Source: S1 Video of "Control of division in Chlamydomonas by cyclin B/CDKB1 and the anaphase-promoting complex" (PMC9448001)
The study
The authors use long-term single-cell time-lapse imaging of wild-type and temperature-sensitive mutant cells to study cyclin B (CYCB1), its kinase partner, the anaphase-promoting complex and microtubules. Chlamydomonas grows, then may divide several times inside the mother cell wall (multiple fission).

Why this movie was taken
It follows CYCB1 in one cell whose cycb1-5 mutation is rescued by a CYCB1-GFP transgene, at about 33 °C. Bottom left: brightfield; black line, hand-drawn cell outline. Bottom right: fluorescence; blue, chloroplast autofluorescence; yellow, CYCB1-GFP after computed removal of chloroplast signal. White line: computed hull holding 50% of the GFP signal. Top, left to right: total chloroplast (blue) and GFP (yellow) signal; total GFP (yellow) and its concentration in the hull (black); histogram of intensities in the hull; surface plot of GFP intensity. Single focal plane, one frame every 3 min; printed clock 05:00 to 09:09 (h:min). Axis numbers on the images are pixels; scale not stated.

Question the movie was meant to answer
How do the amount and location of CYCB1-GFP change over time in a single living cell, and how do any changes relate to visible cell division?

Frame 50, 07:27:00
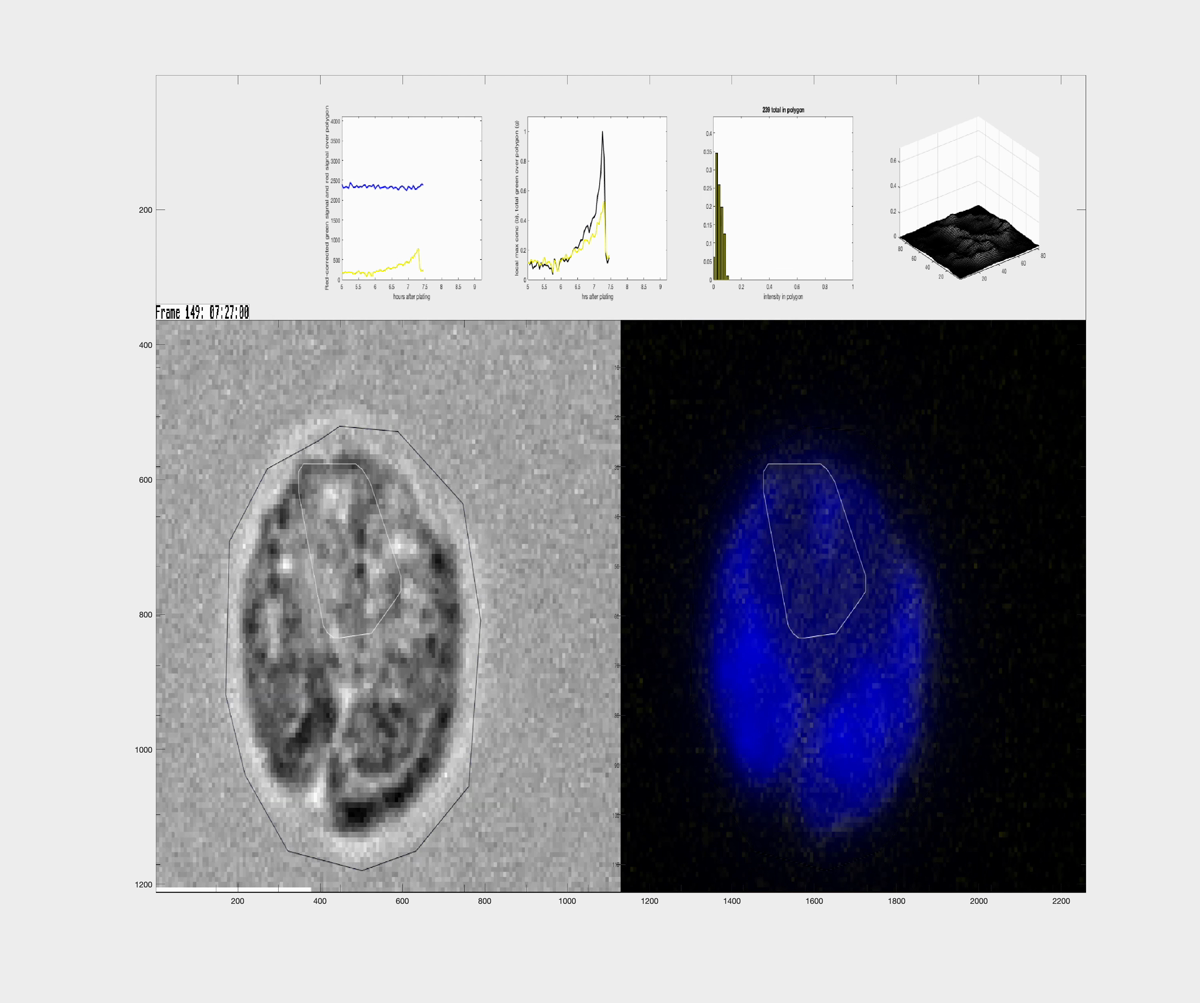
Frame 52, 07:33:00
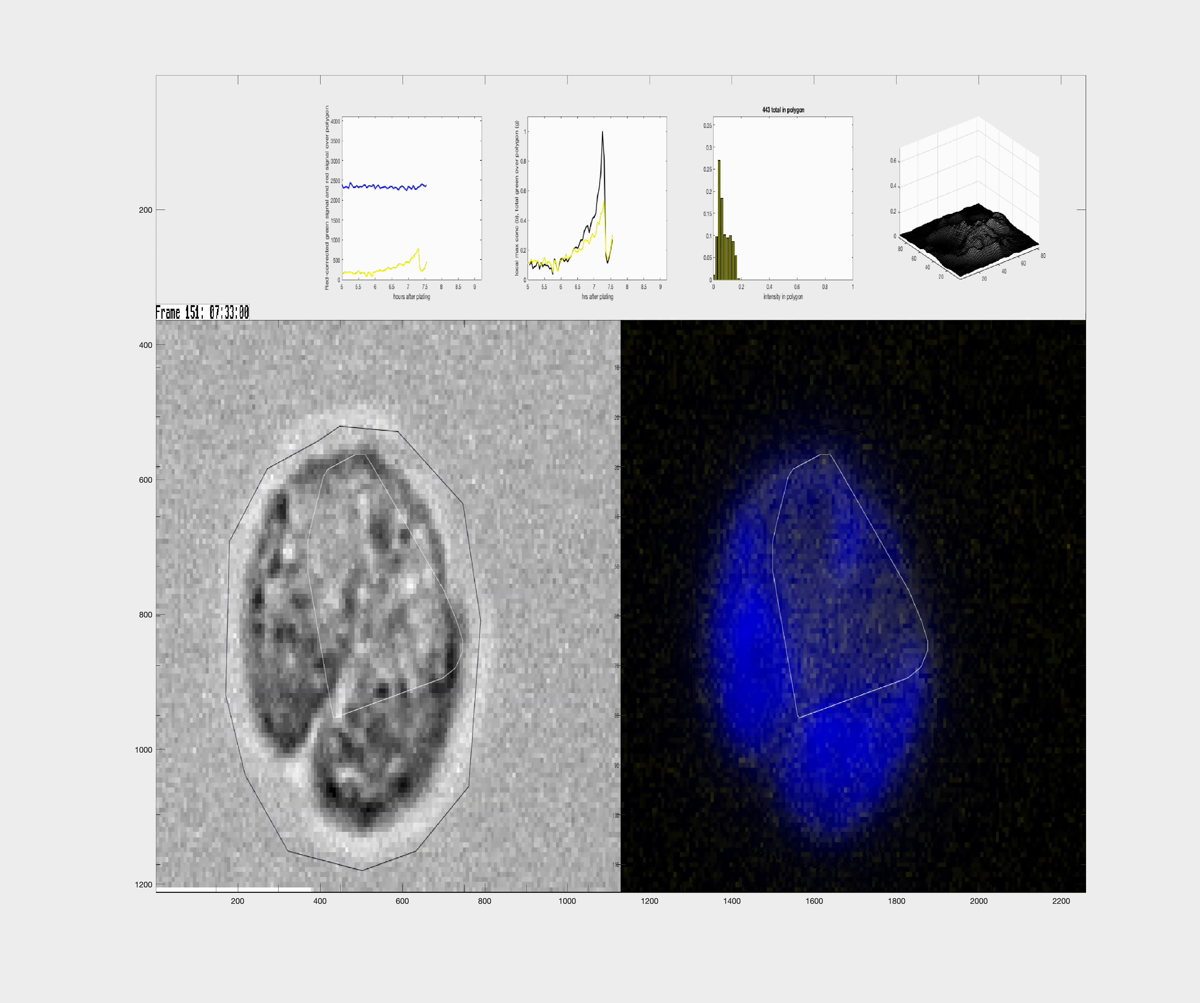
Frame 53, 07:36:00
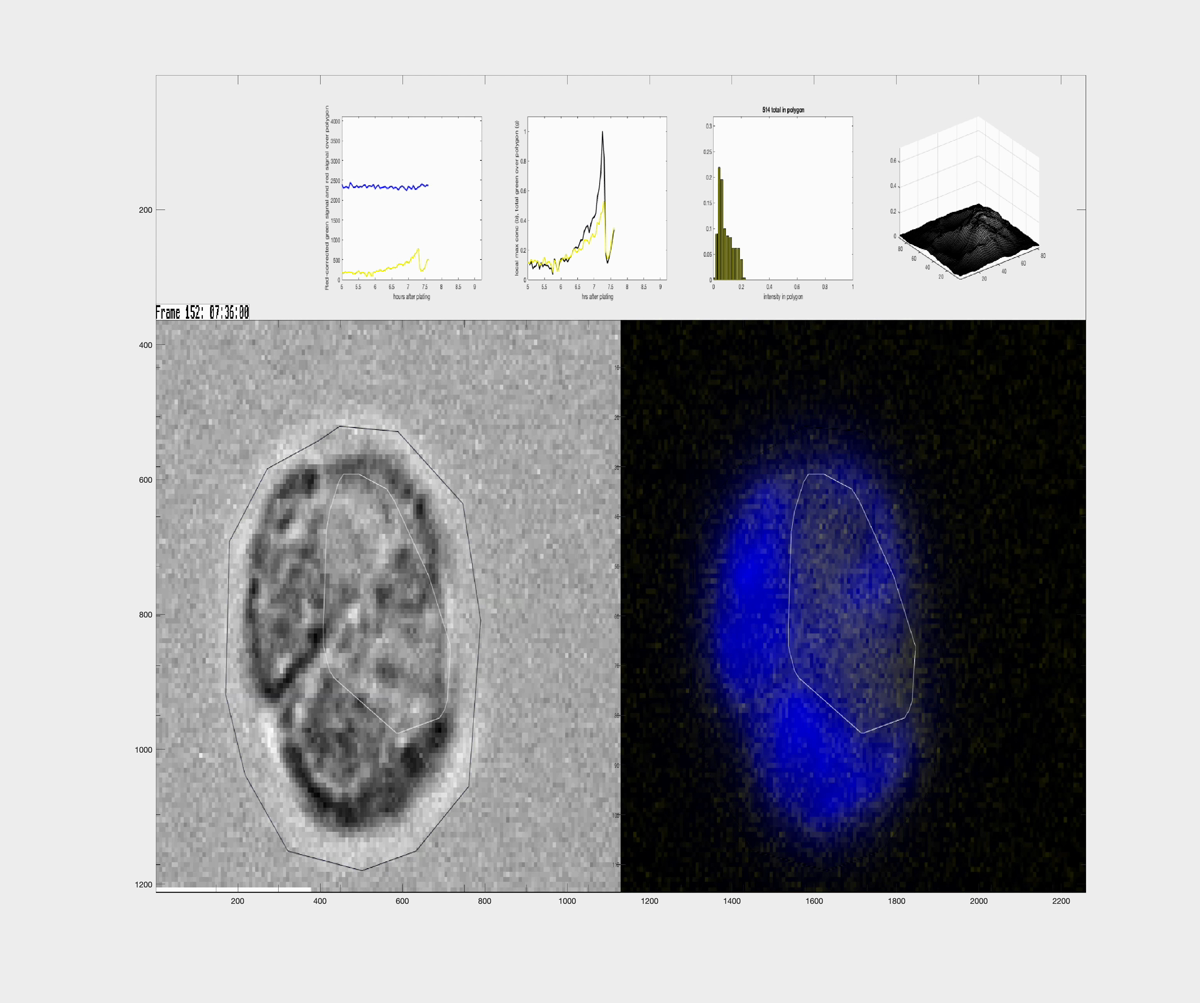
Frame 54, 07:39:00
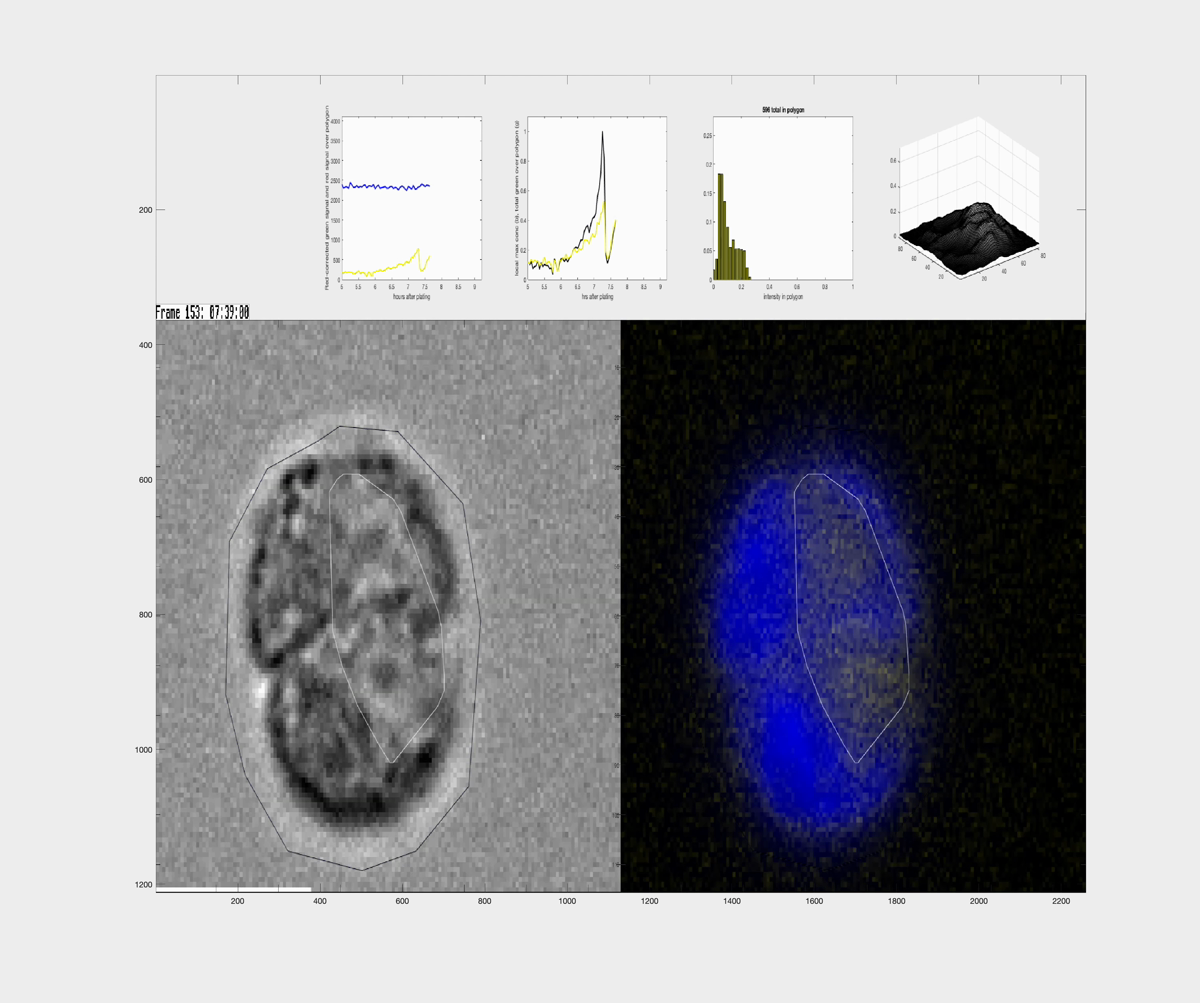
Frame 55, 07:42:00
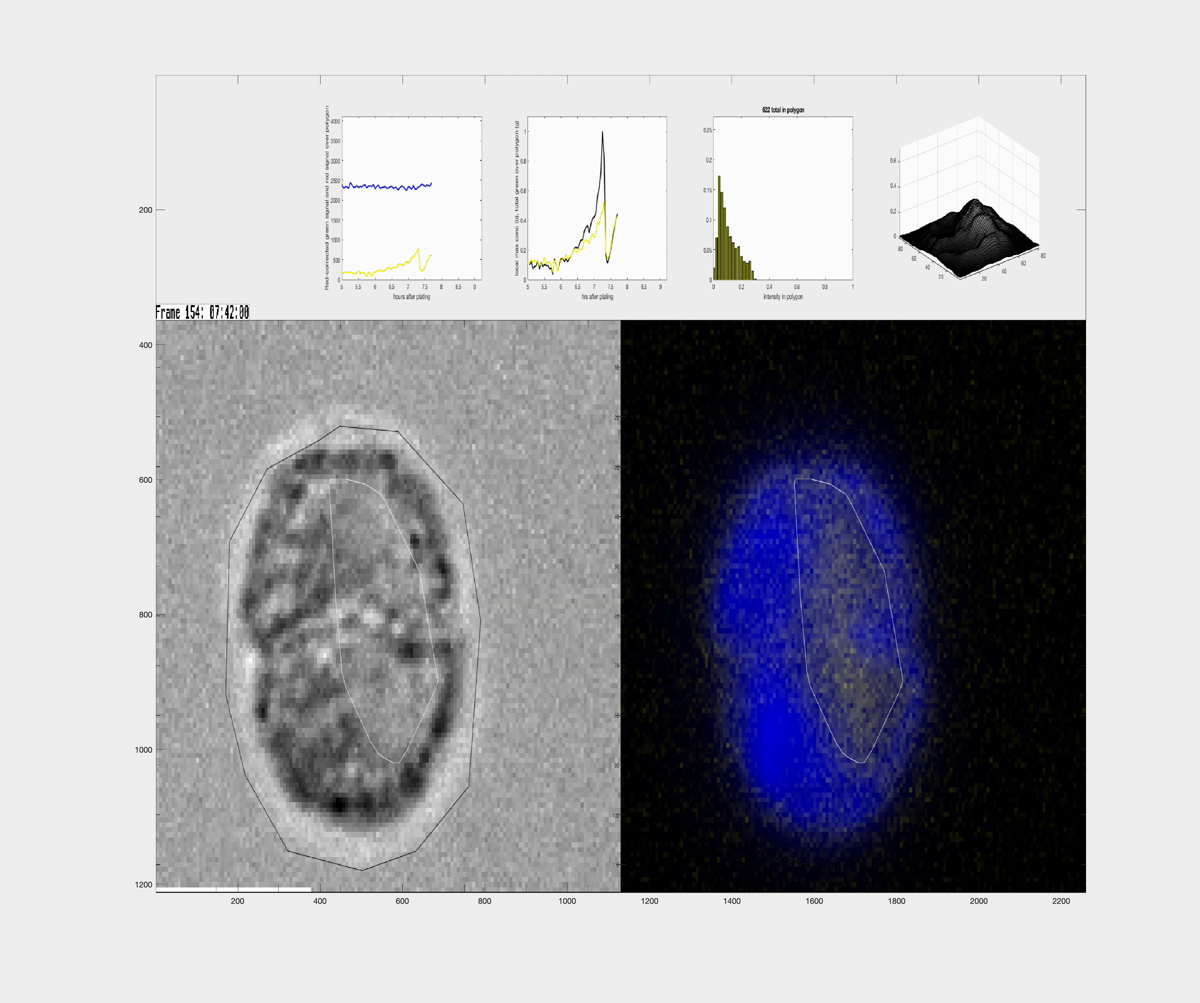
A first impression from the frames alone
CYCB1 spreads out one time point before it disappears, in successive rounds. Seen: the pool broadens at 07:18 and at 07:51 while total GFP stays near its maximum, and by the next time point it has collapsed. In round three most pools broaden at 08:33, before the collapse at 08:36. Inference: redistribution and destruction are separate steps, so CYCB1 may move onto a spindle or escape through open nuclear-envelope poles before proteolysis. Release could expose it to a differently located destruction machinery. Rotation or focus could contribute, especially in round three.

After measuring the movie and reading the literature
Cyclin B pool widens just before it vanishes
In a dividing green alga, the mitotic regulator cyclin B changes from a compact pool to a wider or longer one minutes before it is destroyed, most likely because the nuclear pool is reshaped between separating spindle poles, a sequence the source paper largely describes already.

Cyclin B switches on mitosis and must then be destroyed. The first reader saw the cyclin pool of one Chlamydomonas cell spread one 3-minute frame before vanishing, and proposed that redistribution and destruction are separate steps.

What could not be tested comes first. S1 has no spindle or nuclear-envelope marker, so the cause of its spreading is inferred. The decisive APC-inactive test exists only as one displayed cell in Fig 3A, where a compact pool becomes broad and stays bright. And the cdkb1 mutant movie, where cyclin is never lost, contains single-step drops as large as those in S1, so S1 alone is weak evidence.

The spreading itself is there. In round one the width jumps from 81 to 124 pixels after seven frames at 71-82, while total rises 15%; the next frame holds 31%. In round two both daughter pools flatten before loss. In round three 3 of 4 pools broaden by shape, but only 2 of 4 dim at the centre, and movement may contribute. The three steps are the largest non-collapse drops of relative peak in S1.

The paper's 1-minute z-stack movie with the microtubule marker EB1 gives context. Of seven strong, distinct loss events with a usable baseline, five widen by more than 25% before loss, one of these at only one of two detected centres; two rise only 16% and 21%, though they become rounder. My first count, four of four, used hand-picked cells. In all seven, EB1 foci or a spindle precede the loss. In four timed cells widening led a 40% loss by 5-9 minutes at 27 C. The best reading is that the nuclear or spindle-region pool is reshaped between separating poles, then destroyed. Loss may begin gradually while the pool is still wide, so the steps overlap.

Escape into the cytoplasm is at most minor then: cytoplasmic signal rises clearly in 2 of 4 cells and weakly in 2, a late-starting fifth shows no rise, and the nuclear region stays 7-13 times reference. Blur is not excluded.

The source paper already reports cyclin at the poles just before spindle formation, then a midzone band, then degradation. Fig 12 shows the widening; Fig 2 shows compact, broad, gone; S2 Fig is compatible. Ordered cyclin B loss is known in human cells and nuclear leakage in Dictyostelium. What remains new is a measured widening with its lead time, in one movie, and a tentative small leak.

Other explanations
1. Escape through open nuclear-envelope poles as main cause: about 10%. For: own-cell cytoplasm rises around pole/spindle appearance clearly in 2 of 4 cells (C 0.76 to 1.0-1.19; E about 1.1 to 1.4) and weakly in 2 (A 1.45 to 1.6-1.69, already creeping up; D 1.6-1.75 to 1.86). Against: fifth cell B shows no rise from its late start (1.41, 1.39, 1.37); nuclear region stays 7-13 times reference; blur from a wider pool is not excluded.
2. Rotation or focus: under 5% round 1, about 20% round 2, about 40% as contributor in round 3. For: equal steps in cdkb1-1. Against: sharpness unchanged; S9 projections.
3. One continuous process: about 15%. For: in the S9 normalised traces total is already drifting down while some pools are still wide, and the last diffuse phase coincides with loss. Against: widening begins with total flat or near maximum.
4. Release to a separately located destruction machinery: untested. CYCB1 is still concentrated in the spindle region when loss begins.

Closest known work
PMC9448001 (source, opened) is nearest: pole concentration, midzone band, then degradation in the same system. Left as new: only the size and lead time of the widening (5 of 7 S9 events) and a possible small cytoplasmic rise.
PMC11445581 (opened; human cells): Cyclin B1 disappears first from chromosomes, spindle and centrosomes, by proteolysis in place rather than displacement; it also cites Drosophila. Same: spatially ordered loss. Differs: open mitosis, no nuclear widening.
PMC10216430 (opened; Dictyostelium): a nuclear marker leaks out when the envelope is permeabilised in prophase. Same kind as rival 1. Differs: not cyclin B, and the marker leaves fully.
PMC8081180 (not opened; seen in search): Chlamydomonas MCM imaging.

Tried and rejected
A check: wrong crop, discarded, redone in a check.
A check round-3 pools: misplaced seeds, redone; result weaker than the first reader's wording (3 of 4 by shape, 2 of 4 by centre intensity).
'4 of 4 S9 cells widen' came from hand-picked cells; replaced by a search over the movie, which lowered it to 5 of 7.
That search also returned weak events: some pass (for example (219,298) at the field edge, and pools in already divided cells), others do not; not counted because cells are cut off, crowded or have no baseline.
Large one-step drop as a unique sign of impending loss: rejected by cdkb1-1.
Focus jump as cause of round 1: rejected.
Fixed-ring cytoplasm replaced by chloroplast-masked own-cell cytoplasm with control positions.
S9 frames with failed GFP display excluded or ratioed.

